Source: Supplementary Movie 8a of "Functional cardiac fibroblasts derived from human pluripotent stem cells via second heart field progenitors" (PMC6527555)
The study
The authors work on making cardiac fibroblasts from human pluripotent stem cells, and compare them with primary adult heart fibroblasts and skin fibroblasts. One test is to grow each fibroblast type together with stem-cell-derived heart muscle cells (cardiomyocytes) and record electrical activity.

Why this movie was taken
It is the 50:50 mixture of cardiomyocytes and stem-cell-derived cardiac fibroblasts, both from the human embryonic stem cell line H9-cTnT-GFP, grown as a monolayer on Matrigel-coated silicone sheet. Companion movies show cardiomyocytes alone, 10% fibroblasts, and the other fibroblast types. The cells carry FluoVolt, a membrane voltage dye whose fluorescence rises on depolarisation. Single greyscale panel, 80 x 80 pixels, CCD camera, 37 °C. Recordings were 10 s at 200 frames per second; how the 501 frames of this file (about 249 distinct) map onto that is not stated. No clock or scale bar; pacing is not mentioned for this movie.

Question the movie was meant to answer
How does electrical activity spread over time across a monolayer that is half fibroblasts?

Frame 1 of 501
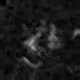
This monolayer mixes two cell types derived from the same human embryonic stem cell line. Cardiomyocytes fire action potentials: sodium and calcium channels open, the membrane depolarises, and current passes through gap junctions to excite their neighbours. Cardiac fibroblasts do not normally fire. In other cultures, they can couple to cardiomyocytes, draining current and conducting passively, or separate them as poorly coupled gaps. Stem-cell-derived cardiomyocytes often beat spontaneously, so a wave could start without pacing. At half fibroblasts, the experiment asks whether excitation still sweeps across as one front or becomes slow, broken or circulating.

FluoVolt signal lies almost entirely within a roughly round territory. Companion monolayers of this study show a similar compact outline, so the dark surround is probably beyond the cells' edge rather than resting cardiomyocytes. Inside it, an angled band and a broader elongated patch lie on opposite sides of a dim central area; a curved strip and a spot at the field's edge lie outside. The bright groups may be depolarised cardiomyocytes, with the dim centre resting or poorly excitable. But one frame cannot separate voltage from uneven dye loading, cell density or the cardiomyocytes' own GFP, which overlaps FluoVolt's emission. Only rise and fall over time will show which regions are active, and neither a wave direction nor a circuit can be inferred yet. Individual cells are not resolved.

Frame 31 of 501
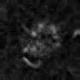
The excitable part of this sheet is active out of step: cardiomyocyte groups a short distance apart appear to gain and lose depolarisation at different times. FluoVolt signal in the angled band fades from its upper end first, its lower end lasting longer, which suggests local repolarisation. The elongated patch across the dim centre bends inward at its top, then breaks into separate spots. Later, new spots brighten above the centre and at the lower margin of the former band, while faint, patchy signal spreads through the lower centre. No single front crosses the active territory. Fibroblasts between the cardiomyocytes probably lengthen or interrupt the conducting paths, but cell identity is not visible here, and contraction could add some brightness change.

The curved strip and edge spot barely change, so my earlier suggestion that they might be depolarised groups now looks unlikely; they are probably fixed fluorescence. The surround beyond the active territory stays dark. Neither a repeat nor a closed circuit has yet appeared.

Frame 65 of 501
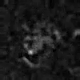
The dim centre is excitable after all, at least in part: cardiomyocytes there now appear to depolarise while groups above them repolarise, which corrects my earlier suggestion that it might be poorly excitable. FluoVolt signal in the two upper spots lingers, then fades, as scattered central activity gathers into a bent band running from the lower margin up to the centre and across toward the opposite side. The band then weakens and spreads out, while a compact group at its lower end rises quickly to become the brightest in the field. That exact spot had been dim; its neighbours were active earlier, so they or the band may have excited it late, though local pacemaking or contraction could also brighten it.

This sequence fits slow conduction along winding paths, where fibroblasts probably load or separate the cardiomyocytes and neighbours recover at different times. Such delays favour re-entry, but no closed loop can be traced. On the opposite side, activity passes outward: the upper part of the patch peaks first, and its outer neighbours peak about 13 frames later and stay bright longest. The surround remains dark.

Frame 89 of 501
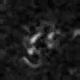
The active cardiomyocytes seem to be starting another round: two groups on opposite sides of the centre depolarise as the cells between them repolarise. On one side, FluoVolt signal appears first as a small spot, then lengthens obliquely and strengthens into an angled band. Opposite it, diffuse activity gathers more slowly into two spots, while the outer patch that had stayed bright fades. A band and patch flanking a dim centre recall the opening pattern, the first hint of a repeat. Re-entry could produce this, but so could a local pacemaker exciting both sides by unequal, fibroblast-lengthened routes; no complete circuit is visible.

The compact lower group stays bright and then broadens toward the centre, suggesting prolonged depolarisation or later recruitment of neighbours. A faint arc now runs from it toward the curved strip. The arc flickers with the neighbouring cells while the strip itself hardly changes, so excitable cells probably reach the territory's margin but not the strip. Another weak arc appears above the centre, while the surround remains dark.

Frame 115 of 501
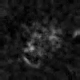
The cardiomyocytes around the centre now carry a broken ring of depolarisation that loses its order instead of closing into a circuit. FluoVolt signal in the angled band weakens and spreads into a thin arc reaching toward the lower group. That group breaks up while neighbours on its inner side brighten, probably recruited from it. Gaps remain in the ring, and no bright front travels round it. The arc then fragments as weak, patchy signal fills the previously dim centre. This could be excitation creeping inward through sparse cardiomyocytes, passive spread through coupled fibroblasts, or many small groups depolarising out of step.

The band's fading and the patchy centre resemble the first round, modestly strengthening the case for a repeat, though the far side behaves differently: its lower spot fades while the upper one lasts, then spreads outward. Late on, the lower group regathers a bright focus, perhaps firing again. The faint link toward the curved strip is lost first near the strip, while its stretch beside the central cells persists with them and the strip itself does not change, so excitable cells probably stop short of it.

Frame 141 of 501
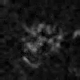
The cardiomyocytes of the centre now depolarise as a patchy bridge between the two sides, and groups above them follow. FluoVolt signal first gathers in a small spot at the upper edge of the centre, then in a central cluster that extends toward the far-side group. The long-active lower group fades and spreads inward, until a broken, bent band links both sides around a dark pocket. The far-side signal meanwhile shifts outward into separate spots, consistent with its inner cells repolarising while outer neighbours are recruited.

The bent band recalls the first round, but the order differs: the upper groups then preceded it, whereas now they brighten after it forms. The same sites are therefore re-excited without a fixed sequence, which argues against one stable circuit or pacemaker route. Fibroblasts probably leave several weak paths whose availability changes as the cells recover, though independently firing groups remain possible. The outer sheet stays quiet.

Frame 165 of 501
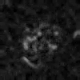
The cardiomyocytes appear to begin a third round on both sides of the centre as the bridge between them repolarises. FluoVolt signal in the bridge breaks up, and the long-active lower group shrinks to one bright focus, then fades. As that focus weakens, a spot across from the far side strengthens and lengthens obliquely inward, followed by an outer patch just below it. Meanwhile the far-side activity, which had spread outward, concentrates in a lower spot that extends back toward the centre, and a smaller spot appears above it. The upper group dims as a focus brightens on its central side, probably a neighbour recruited in turn.

A lengthening spot facing two spots recalls the second round's onset, so I probably leaned too far against a recurring source: the start may be more repeatable than the path that follows. A pacemaker, re-entry or several loosely coupled foci could each do this. No complete loop is visible, and the outer sheet stays quiet.

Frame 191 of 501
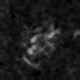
The cardiomyocytes continue the third round, with excitation seeming to pass partway around a small dark pocket beside the centre. FluoVolt signal concentrates at the inner end of the oblique band while the outer patch weakens. Cells on the pocket's inner side then brighten, closing a faint, uneven ring, and as its outer part fades, a bright focus regathers at or near the lower group. That order is the best hint so far of circulation, perhaps around cells still refractory or poorly coupled fibroblasts. But the band stays bright throughout and the inner cells were already weakly active, so one site firing along unequal routes is also possible.

On the far side, the lower spot spreads out and fades while the upper one lengthens inward into a second oblique band. The second round also lost its lower far-side spot, kept the upper and regathered the lower focus, so part of the path after the start also seems repeatable. The outer sheet stays quiet.

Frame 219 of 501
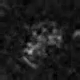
The third round now runs its course, with the lower cardiomyocyte group holding depolarisation longest while activity elsewhere breaks up. FluoVolt signal there strengthens and lengthens toward the centre as the neighbouring oblique band fades, peaking about 30 frames after it, as if excitation had passed slowly between them. On the far side, the second oblique band splits into two spots, then spreads outward into a broad patch, consistent with outer neighbours being recruited as its middle repolarises.

Weak central activity then partly bridges the two sides, and small spots and a thin arc brighten above it. The second round also formed a bridge before its upper groups, which strengthens the case for a partly repeatable route, probably set by where fibroblasts leave conducting paths. Late on, the lower band dims and a small spot appears just above its bright end, inside the formerly dark pocket. Some cells there are therefore probably excitable and were refractory or not yet reached when the band fired. This may be excitation moving on from the lower group, which keeps circulation possible, or only local recruitment. The outer sheet stays quiet.

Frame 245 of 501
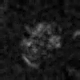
The cardiomyocytes now reach the third round's late phase, with activity moving through the once-dark pocket while the oblique band is silent. The spot inside the pocket strengthens in FluoVolt signal as the lower group below it fades, so the two probably fired in turn. By the end it opens into a diffuse patch reaching toward the pocket's outer side. At almost the same time as the spot, far-side activity concentrates into a focus facing the centre. These paired foci are not a new onset: the band last peaked near frames 82 and 177, so it is not due again until about frame 270. They could share a hidden path or fire independently.

Both foci weaken, the far-side one spreading into a patch with a brighter outer spot, probably neighbours recruited as the middle repolarises. Groups above the centre then depolarise together as a broad, uneven patch, without a new bridge between the sides. Different parts of this disc are thus active in every part of the cycle, which fits slow, delayed conduction between fibroblasts or groups firing on their own. The outer sheet stays quiet.

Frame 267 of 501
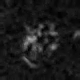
The near-side cardiomyocytes start the fourth round on time, and activity appears to enter it from the round before. FluoVolt signal in the diffuse patch on the pocket's outer side strengthens and lengthens obliquely inward into a bright band, about 100 frames after the band last rose. Over the last cycle, activity has therefore moved from the band to the lower group, into the pocket, out to its outer side and back to the band. This is the first sequence that makes a complete turn. Its return leg is faint and stepwise, so re-entry is supported but not proved; separate groups firing in a fixed order would look similar.

On the far side, the broad patch fades almost away before a lower spot regathers and an upper one brightens, so a band facing two spots again marks the strong phase.

Above the centre, the broad patch narrows to a strip whose inner end stays active longest, consistent with cells around it repolarising first. The near-side band grows toward that end, so the strip is unlikely to have triggered it. Weak foci also brighten in the lower centre, but no continuous bridge forms, and the outer sheet stays quiet.

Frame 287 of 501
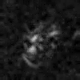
The near-side cardiomyocytes repeat the third round's path, with excitation seeming to pass partway round the dark pocket. FluoVolt signal sharpens at the band's inner end, peaking near frame 280, as the outer part separates into a patch and fades. Weakly active cells on the pocket's inner side then brighten, and signal gathers into a bright lower group that is still rising as the interval ends. On the far side the lower spot fades while the upper one lengthens obliquely outward, again as before.

This recurrence suggests the sheet's structure fixes much of the route, probably as strands of coupled cardiomyocytes between fibroblasts. The path was entered this time from the pocket's outer side, which favours circulation. But the inner band stays bright while the lower group rises, so one source feeding a slow path fits too. Overlap could also reflect prolonged action potentials or contraction.

Above the centre, the strip weakens into thin, faint arms, probably as its cells repolarise. The outer sheet stays quiet.

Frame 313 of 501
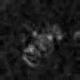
The cardiomyocytes carry this round into its late phase much as in the third round, with depolarisation lasting longest in the lower group as the far side splits. FluoVolt signal in the lower group peaks about 16 frames after the inner band, once the band has begun to fade. That delay is roughly half the third round's, so the handover is repeatable in order but not in speed. The lower group then dims and breaks up, extending outward rather than toward the centre.

On the far side, the oblique band bends outward into a hook, then leaves an inner and an outer focus, probably because the cells between them repolarise first. Weak signal fills the centre diffusely, perhaps sparse cardiomyocytes firing or passive spread through coupled fibroblasts.

Late on, a compact spot appears quite abruptly near the faded band's upper end. The same place brightened near frames 35, 131 and 217, so this is a recurring late step of the round, some 30 to 50 frames after the band, rather than a stray re-excitation. The band may excite it through slowly conducting cells, or it may have its own rhythm. The outer sheet stays quiet.

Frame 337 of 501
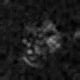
The cardiomyocytes finish the fourth round much as they finished the third. FluoVolt signal in the lower group condenses into one bright focus with a smaller spot above it in the dark pocket, while the inner far-side focus facing the centre strengthens at nearly the same time. The oblique band is dark, so these paired foci again belong to the middle of the cycle, not to a new onset. They come roughly 95 frames after the last pair, close to the 95 to 103 frames between the band's own peaks. That regularity fits a pacemaker or re-entry equally well.

The far-side activity then spreads into a broad patch with a separate outer spot, probably as neighbours are recruited, and cells above it brighten into an uneven arc. The compact upper spot fades without an obvious successor. The lower focus weakens late as the pocket spot and an outer neighbour form a small, broken chain, again moving activity from the lower group through the pocket toward its outer side. A patch also brightens on the pocket's central side. The diffuse central signal breaks up, no loop has yet closed in this round, and the outer sheet stays quiet.

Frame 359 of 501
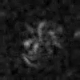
The cardiomyocytes begin the fifth round as they began the fourth: broad activity above the centre shrinks to a strip while the near side regains strong depolarisation from the pocket's outer side. FluoVolt signal above the centre is lost first from the outer part of the patch, probably as those cells repolarise, and persists in a curved strip whose lower end extends toward the centre. On the far side the broad patch fades into a thin, broken oblique chain, with one spot emerging near its top; two clear foci have not regathered.

On the near side, the lower focus fades as the small chain of spots merges into a bright focus. This is the second time that activity has moved from the lower group through the pocket to the place where the band starts, which again fits circulation. Against simple one-way travel, the patch across the pocket sharpens over the same period, so these inner cells are active before the focus has peaked. Parallel recruitment, or loosely coupled groups separated by fibroblasts, could explain that. The strip nearly meets the inner patch only after that patch has brightened, so it probably did not trigger it.

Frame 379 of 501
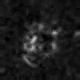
The near-side cardiomyocytes again carry excitation inward beside the dark pocket, and the far side regathers its two foci, so the fifth round repeats the course of the third and fourth. FluoVolt signal in the near-side focus lengthens obliquely toward the centre, then sharpens at its inner end about 98 frames after the last peak there, while its outer part fades to a thin rim. This brings activity from the pocket's outer side back to the band for a second time. The patch on the pocket's inner side meanwhile dims and spreads, then regathers slightly closer to the pocket after the band has sharpened. That late brightening restores the earlier order, so I probably weighed the patch's early activity too heavily against sequential spread. The return leg remains weaker than the band, so a circuit is likely at best, not shown.

On the far side, the thin chain breaks into an upper spot that strengthens steadily and a lower one that follows. Above the centre, the strip now lasts longest at its outer end, the reverse of the fourth round, so recovery there varies even while the main route repeats, perhaps with local fibroblast loading. The outer sheet stays quiet.

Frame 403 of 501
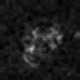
The near-side cardiomyocytes again hand depolarisation to the lower group, while the far side departs from its usual course. FluoVolt signal in the lower group rises quickly and peaks as the oblique band above it fades, about 12 frames behind it. This third appearance of the order strengthens the case for a structurally fixed local path. The lower group then declines slowly, consistent with slow repolarisation or staggered activity among its cells. The band fades from its lower part while activity shifts to cells beyond its upper end, the recurring late spot, and excitation has not yet moved on from the lower group into the pocket.

On the far side, the lower spot persists rather than fading early, an outer focus is recruited, and the upper spot extends inward. A weak, patchy bridge then nearly joins it to the near side across the upper centre. This suggests slow invasion from the far side, perhaps through sparse cardiomyocytes or passively through coupled fibroblasts, though scattered local firing could look similar. The outer sheet stays quiet.

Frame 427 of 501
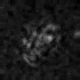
The cardiomyocytes reach the fifth round's middle phase, this time with the far side leading. As FluoVolt signal leaves the lower group, the inner far-side focus facing the centre strengthens quickly and then stays bright, while its outer and lower neighbours fade at different rates. Only later do two near-side spots emerge above the fading group, the outer one first and the other in the dark pocket. The oblique band is silent, so this is the usual mid-cycle pair, about 100 frames after the last. The lag fits what the peaks now show: the far side's outer focus has fired about every 87 frames, the near-side band about every 98. The two sides are therefore drifting apart and are probably coupled only weakly, or have separate sources.

The upper bridge did not carry a clear front across: its far-side end condensed into the focus while the spot at its near-side end persisted and slowly weakened. I therefore probably overread it as invasion. Late on, cells above the far-side focus brighten into an arc, and a weak oblique strand extends through the centre. A dark strip separates this strand from the near-side spots, perhaps refractory cardiomyocytes or poorly coupled fibroblasts. The outer sheet stays quiet.

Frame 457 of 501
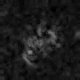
The cardiomyocytes pass the quiet part of the near-side cycle, with weak activity spreading through the centre before the oblique band is due. The two near-side spots weaken into diffuse FluoVolt signal on the pocket's outer side while the central strand strengthens, then broadens. By the end, weak activity crosses much of the dark strip between them, so these cells are probably excitable and had been refractory or recruited late, rather than simply uncoupled. As the strand fades, a compact focus appears fairly quickly beside its lower end, in the lower group. The strand may have excited it, though local firing is also possible. The outer-side activity is the usual approach to the band, but fainter and less ordered than in the last two rounds, so any circuit here is harder to follow.

The far side keeps more closely to its earlier courses. Its focus dims and spreads outward into a crescent with a separate outer spot, probably neighbours recruited in turn, while activity above the centre contracts to a short strip. Signal briefly surrounds a dark pocket there, but the ring opens at its top without visible rotation. Fibroblast loading and uneven recovery could favour such variation. The outer sheet stays quiet.

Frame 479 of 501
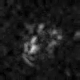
The near-side cardiomyocytes begin the sixth round on time: the oblique band peaks near frame 471, 93 frames after the last. FluoVolt signal condenses quickly from the diffuse activity at the band's inner end, then cells on the inner side of the dark pocket brighten and merge with the lower focus into the brightest group. This fourth appearance of the order favours a route fixed by strands of coupled cells. However, the lower focus was active before the band formed, so excitation probably met or reinforced activity already there. A separate patch brightens on the pocket's outer side, nearly completing a ring, but no front travels round it.

On the far side, the lower spot fades while the crescent condenses and lengthens outward, then splits into two foci as a weaker patch appears below. Above the centre, the strip again lasts longest at its outer end, as in the fifth round. The central strand fades, probably through repolarisation, and the outer sheet stays quiet.

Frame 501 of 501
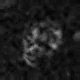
The cardiomyocytes carry the sixth round on much as they did the fifth: depolarisation peaks in the lower group about 15 frames after the band, then leaves the near side in two directions. FluoVolt signal there fades to a thin arch bending toward the centre, while the oblique band weakens from its lower end. A spot beyond the band's upper end brightens and joins it, the late step seen in earlier rounds. The pocket beside the group partly fills, with no rotation visible in this short stretch.

On the far side, the two outer foci merge into a patch, and a weak lower patch condenses into a strong focus facing the centre. That lower site has brightened about every 110 to 115 frames, more slowly than the near-side band at about 97 and the outer far-side focus at about 87. Neighbouring groups thus keep different rhythms.

Overall, excitation recurs along partly fixed, winding local paths, never as one front. The near side seems to circulate at times, while the far side drifts against it. Fibroblasts may cause this by separating or loading cardiomyocytes, but pacemaking and re-entry remain unresolved.

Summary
Cardiomyocytes depolarise and excite their neighbours through gap junctions. Fibroblasts do not normally fire; in other cultures they separate cardiomyocytes or, when coupled, load them and slow conduction. Here FluoVolt signal rose and fell across a roughly round territory, in groups that depolarised out of step. Companion monolayers have a similar outline, so the dark surround is probably beyond the cells' edge. The curved strip and edge spot show no clear cycle and only change slowly, so they are probably not voltage activity.

The near-side oblique band was already bright at the start and then peaked near frames 82, 177, 280, 378 and 471, a steady spacing of about 97 frames. That is about 1.9 s if the file spans 10 s, or 0.5 s if it plays 200 frames per second; the file does not say which. In the last four rounds the lower group peaked 12–31 frames after the band. Spots in a dark pocket and patches on its outer side followed, and led into the next band most clearly between frames 208 and 280 and between 296 and 378. Other groups kept other rhythms: the outer far-side focus about every 87 frames, the lower far-side site about every 110–115.

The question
Across this half-fibroblast monolayer, activity spreads as slow, broken, winding local recruitment. No single front crosses it, and part of the disc is active at every moment (frames 141, 267, 379 and 501). The companion recordings put this in context. With cardiomyocytes alone or 10% of the same fibroblasts, the whole disc fires almost together; at 10%, the front crosses in about 12 frames. With 50% adult heart fibroblasts, groups are also out of step, but less so. With 50% skin fibroblasts, one slow, broad front still crosses in about 90 frames. A high fraction of these fibroblasts therefore goes with loss of synchrony, but each condition is one recording here and cell identity is invisible. Similar effects are known: more myofibroblasts in rat monolayers slow conduction and fragment re-entrant waves (PMC3564921). Whether the source here is re-entry, pacemakers or loosely coupled foci is not settled, and contraction may alter brightness.

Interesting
First, the near side may hold a small circuit. Activity ran from the band to the lower group, into the pocket and back to the band in two rounds, taking a full cycle each time. The pocket itself fires late, so it is not a permanently inexcitable core. I am fairly confident of the band-to-lower-group order, but only moderately of a circuit: the return leg is weak, and shuffled activity can produce phase rotation of similar duration. Cutting the path with a laser, or mapping at higher resolution with troponin and connexin 43 staining, would test it.

Second, the two sides drift. The outer far-side focus and the band shifted by more than half a cycle over the movie, so one source driving both at a fixed delay is unlikely. Weak coupling, intermittent block or separate sources remain. Confidence is moderate, as only five cycles were seen. Pacing or silencing one side would show whether the other depends on it.

Third, fibroblast fraction alone does not explain the pattern, since half skin fibroblasts still allowed one front. Cell arrangement may matter: in rat cultures, cardiomyocytes wired into branching networks conduct even with about 65–75% non-conducting cells (PMC6438583). Different coupling by the two fibroblast types is another possibility. Confidence is low from single recordings; repeated monolayers with the cell layout and connexin 43 mapped would separate these.

